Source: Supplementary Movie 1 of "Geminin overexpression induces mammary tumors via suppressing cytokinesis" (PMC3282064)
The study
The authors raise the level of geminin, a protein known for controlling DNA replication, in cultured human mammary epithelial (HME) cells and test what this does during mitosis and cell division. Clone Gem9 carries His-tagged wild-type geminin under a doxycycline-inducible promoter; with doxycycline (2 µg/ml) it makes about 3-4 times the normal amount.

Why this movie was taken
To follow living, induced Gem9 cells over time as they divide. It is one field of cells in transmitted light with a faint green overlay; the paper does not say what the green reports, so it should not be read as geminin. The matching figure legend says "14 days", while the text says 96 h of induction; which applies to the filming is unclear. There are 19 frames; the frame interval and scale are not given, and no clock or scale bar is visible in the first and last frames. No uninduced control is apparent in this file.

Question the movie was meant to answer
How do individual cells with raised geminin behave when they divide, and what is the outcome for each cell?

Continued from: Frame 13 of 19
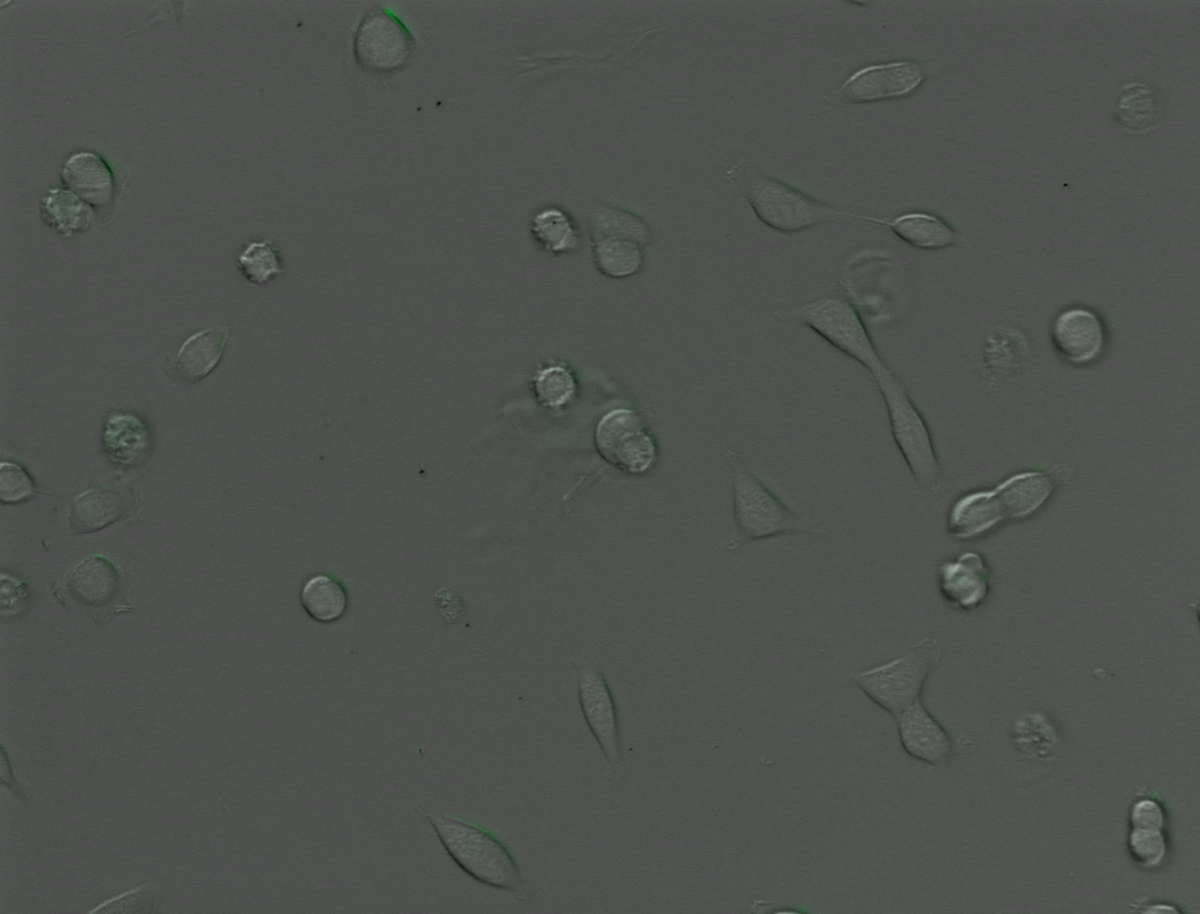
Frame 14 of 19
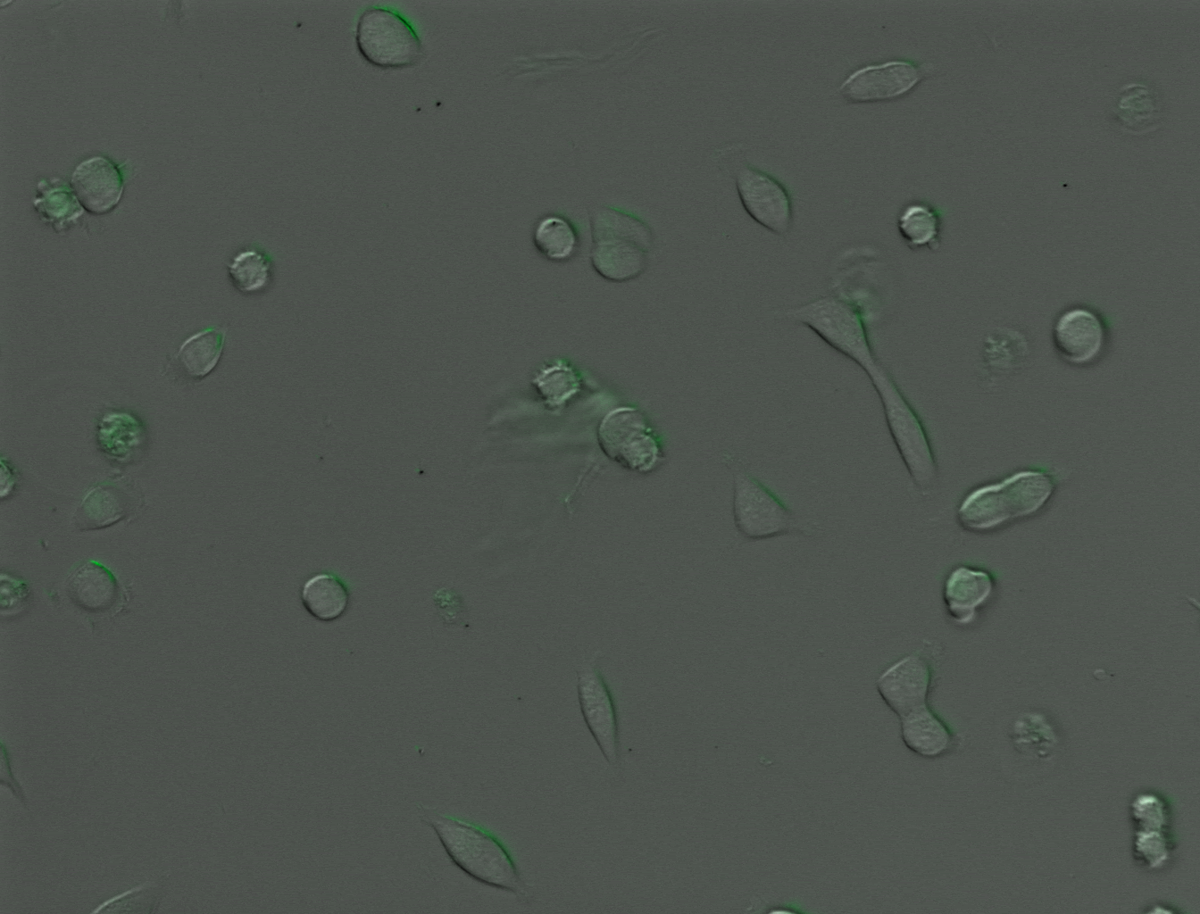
The upper long pair has come apart, the first of the three long pairs to do so. The thread that had been thinning is gone. The left daughter shortens into a compact spindle that keeps some attachment, while the right one rounds up and blebs all over. Abscission could explain this, but so could tension snapping an unfinished bridge as the right daughter contracted; the order is hidden between frames. The left-edge cells that parted just before follow the same pattern: the outer one turns ragged while the other stays spread. Such blebbing may be early apoptosis, so separating may not mean surviving. However, a cell that rounds up quickly also folds its excess membrane into bleb-like bumps (PMC4807848).

The other pairs go the opposite way. In the lower long pair the sharp waist becomes shallow, and the lower right hourglass shortens as its neck broadens. This revives furrow regression, which I had downgraded, although daughters pressing together remains possible. The central pair holds its neck.

At far lower right, both smooth partners of a round doublet turn ragged together, perhaps sisters dying. Yet the ragged cell left of the upper pair smooths again, so blebbing alone does not prove death.

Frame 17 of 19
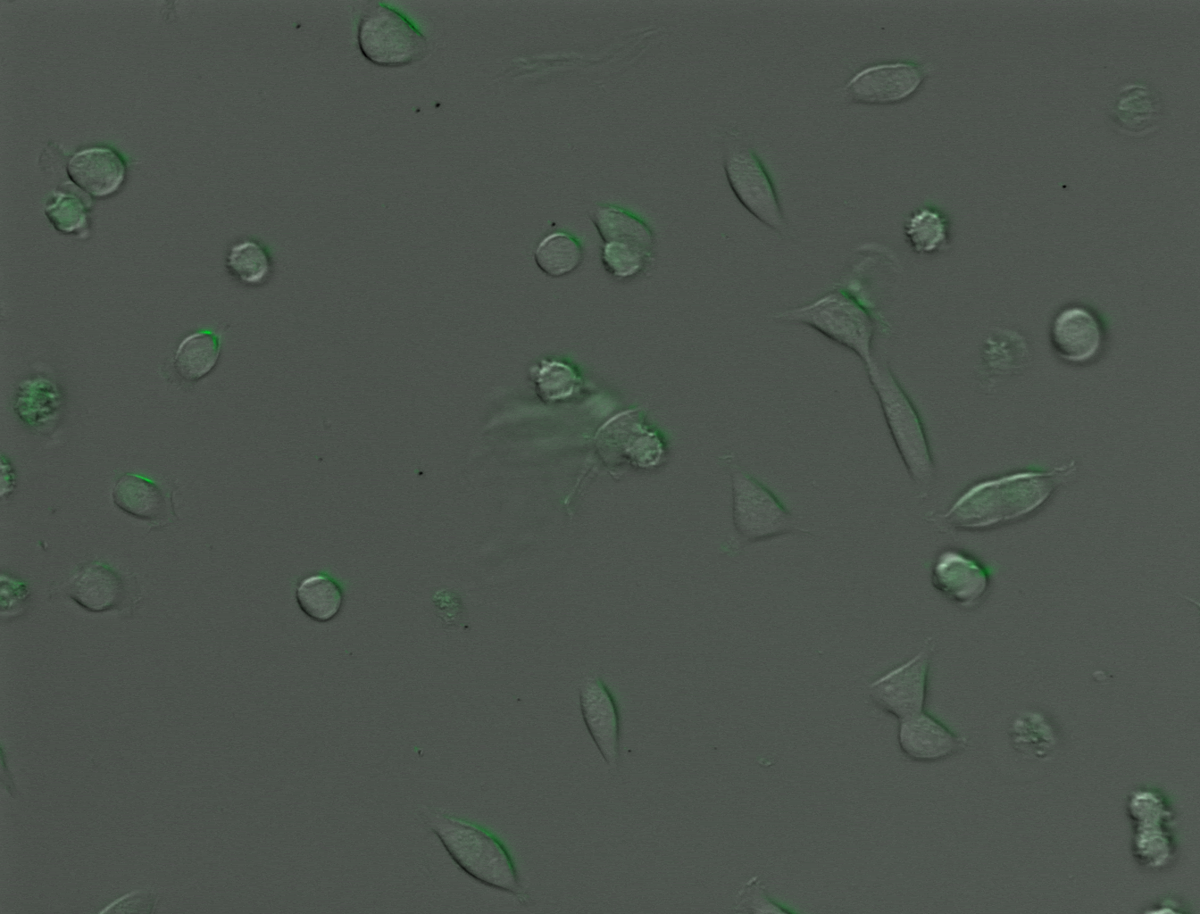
The lower long pair has now lost its waist, and its bodies share one smooth spindle that re-anchors at both ends with fine projections. That fits furrow regression, which would leave one probably binucleate cell. A darker band still divides the interior into two granular halves, however, so the outlines have merged but continuity inside has not been shown: the band could be a gap between two nuclei or the boundary of tightly pressed daughters. The lower right hourglass does the opposite: its neck sharpens as the upper body spreads into a pointed triangle. Its shortening was therefore reversible, and my suggestion of regression there now looks wrong. The central pair's neck narrows by about a quarter while its upper daughter stays spread, yet still holds.

The separated upper daughters keep diverging. The left one lengthens and respreads, while the right stays round and bristling, without fragmenting. Left of them, one of two side-by-side cells abruptly rounds and turns ragged while its partner stays flat. The cell below the merged pair keeps throwing out large blebs, so it is still active and not an inert corpse. The ragged lower right doublet does not recover, consistent with death. The large round cell still has no furrow.

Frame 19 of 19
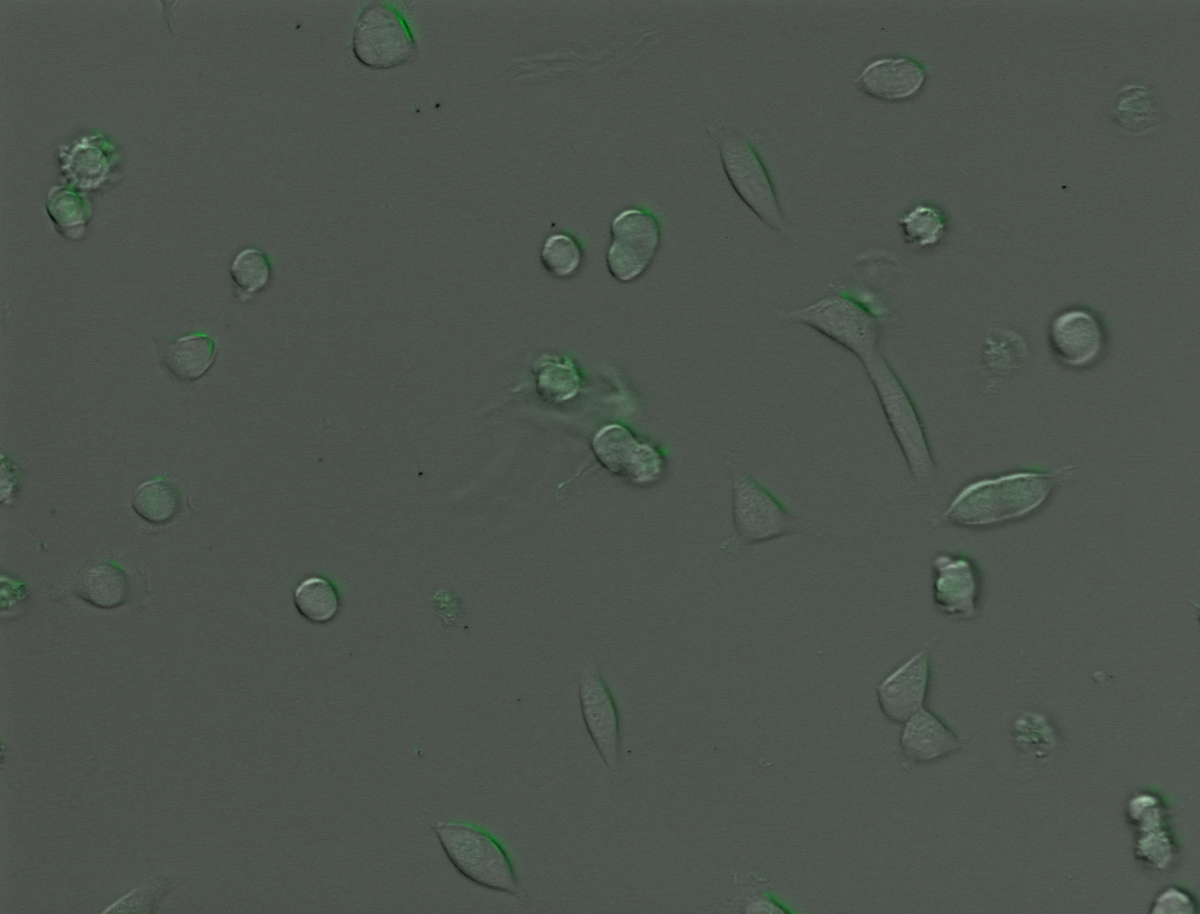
The central pair's link is widening instead of closing. Its neck nearly doubles in width until the upper body runs into the narrow lower one, as if cytoplasm were flowing back through an unsealed bridge. This reverses the narrowing I noted last and makes failed cytokinesis plausible here too, although stretching or overlapping lamellae could reshape the neck. The lower long pair stays one spindle, still with a faint band between its two halves. The hourglass keeps its sharp neck as its upper body rounds.

Of the two cells left of the separated daughters, the ragged one smooths and both contract into a single notched, bean-shaped outline: fusion, regression or tight contact. Below, the flat partner of the granular cell rounds up, so two bodies are distinct and engulfment looks unlikely.

At upper left, the cell that rounded early and stayed smooth erupts in blebs without having furrowed, while its ragged neighbours smooth. It may have died in or slipped out of mitosis, but it was never shown to be mitotic. The separated right daughter and lower right doublet remain ragged, possibly dying. The large round cell never furrows. Without nuclei or a control, neither binucleation nor geminin's role is established.

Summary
After dividing, adherent cells usually respread while joined by a thin bridge, and abscission then cuts it. Pulling by the daughters, cortical contraction and the stability of the bridge all affect the result. The frame interval is not given, so times here are frame numbers. Three long pairs and a left-edge pair were already joined in frame 1, perhaps as sisters, but no furrow was filmed forming.

The left-edge pair parted by frame 13 and the upper pair by frame 14. In each, one partner respread while the other contracted and blebbed. The lower pair's waist was filling by frame 11, reappeared as the pair contracted at frame 13, and was gone by frame 17, leaving one spindle with a darker band across its middle. The central pair kept its link throughout: a thin strand to frame 8, a broad neck from frame 9, narrower again by frames 16 and 17, then at its widest in frame 19.

Elsewhere, cells rounded and blebbed. Some recovered: a left-edge cell ragged in frames 1 to 8 was spread by frame 11. The lower right doublet stayed ragged from frame 14. Three smooth round cells were followed for many frames and none furrowed.

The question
The movie answers this partly. Linked pairs reached different outcomes: late separation with blebbing of one partner (frames 12 to 19), apparent merging (frames 11 to 17), and a link that persisted and widened (frames 1 to 19). The lower right doublet may have died while in contact (frames 14 to 19). The large round cell never divided (frames 1 to 19), another stayed round from frame 10, and one at upper left rounded by frame 8 and erupted in blebs at frame 18. These fit failed or delayed cytokinesis, perhaps with some mitotic arrest and cell death. However, I saw no cell go from rounding through furrowing to two daughters, and no nuclei or chromosomes are resolved, so mitosis, chromosome bridges and binucleation cannot be judged. Without an uninduced control, the movie cannot attribute these outcomes to geminin.

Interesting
1. The upper and left-edge pairs drew out a fine thread or fibre before parting, whereas the bodies of the lower and central pairs spread into their links. Traction may help decide between separation and regression. In HeLa cells bridge tension delays abscission (PMC9730121), yet in fibroblasts it can cut the bridge (PMC5823655). This is tentative, from four pairs. Test it by confining sisters on adhesive micropatterns or lowering contractility, with labelled membrane, midbody and nuclei.

2. Blebbing was often reversible. The left-edge cell respread, the ragged cell left of the upper pair was smooth by frame 14, and upper left cells had smoothed by frame 18. Fast rounding itself folds excess membrane into bleb-like bumps (PMC4807848), so blebbing may reflect contraction or mitotic exit as well as apoptosis. I am confident of the reversal but not of its cause. A live caspase reporter with annexin V would separate these.

3. Many cells became compact between frames 1 and 19: the long spindle near the bottom shortened by about a third and the top right spindle by about two fifths. Others stayed spread, and one left-edge cell respread. Adhesion may be weakening, cells may be entering mitosis, or imaging may be stressing them. Compare uninduced and low-light cultures, using markers for chromatin and focal adhesions.

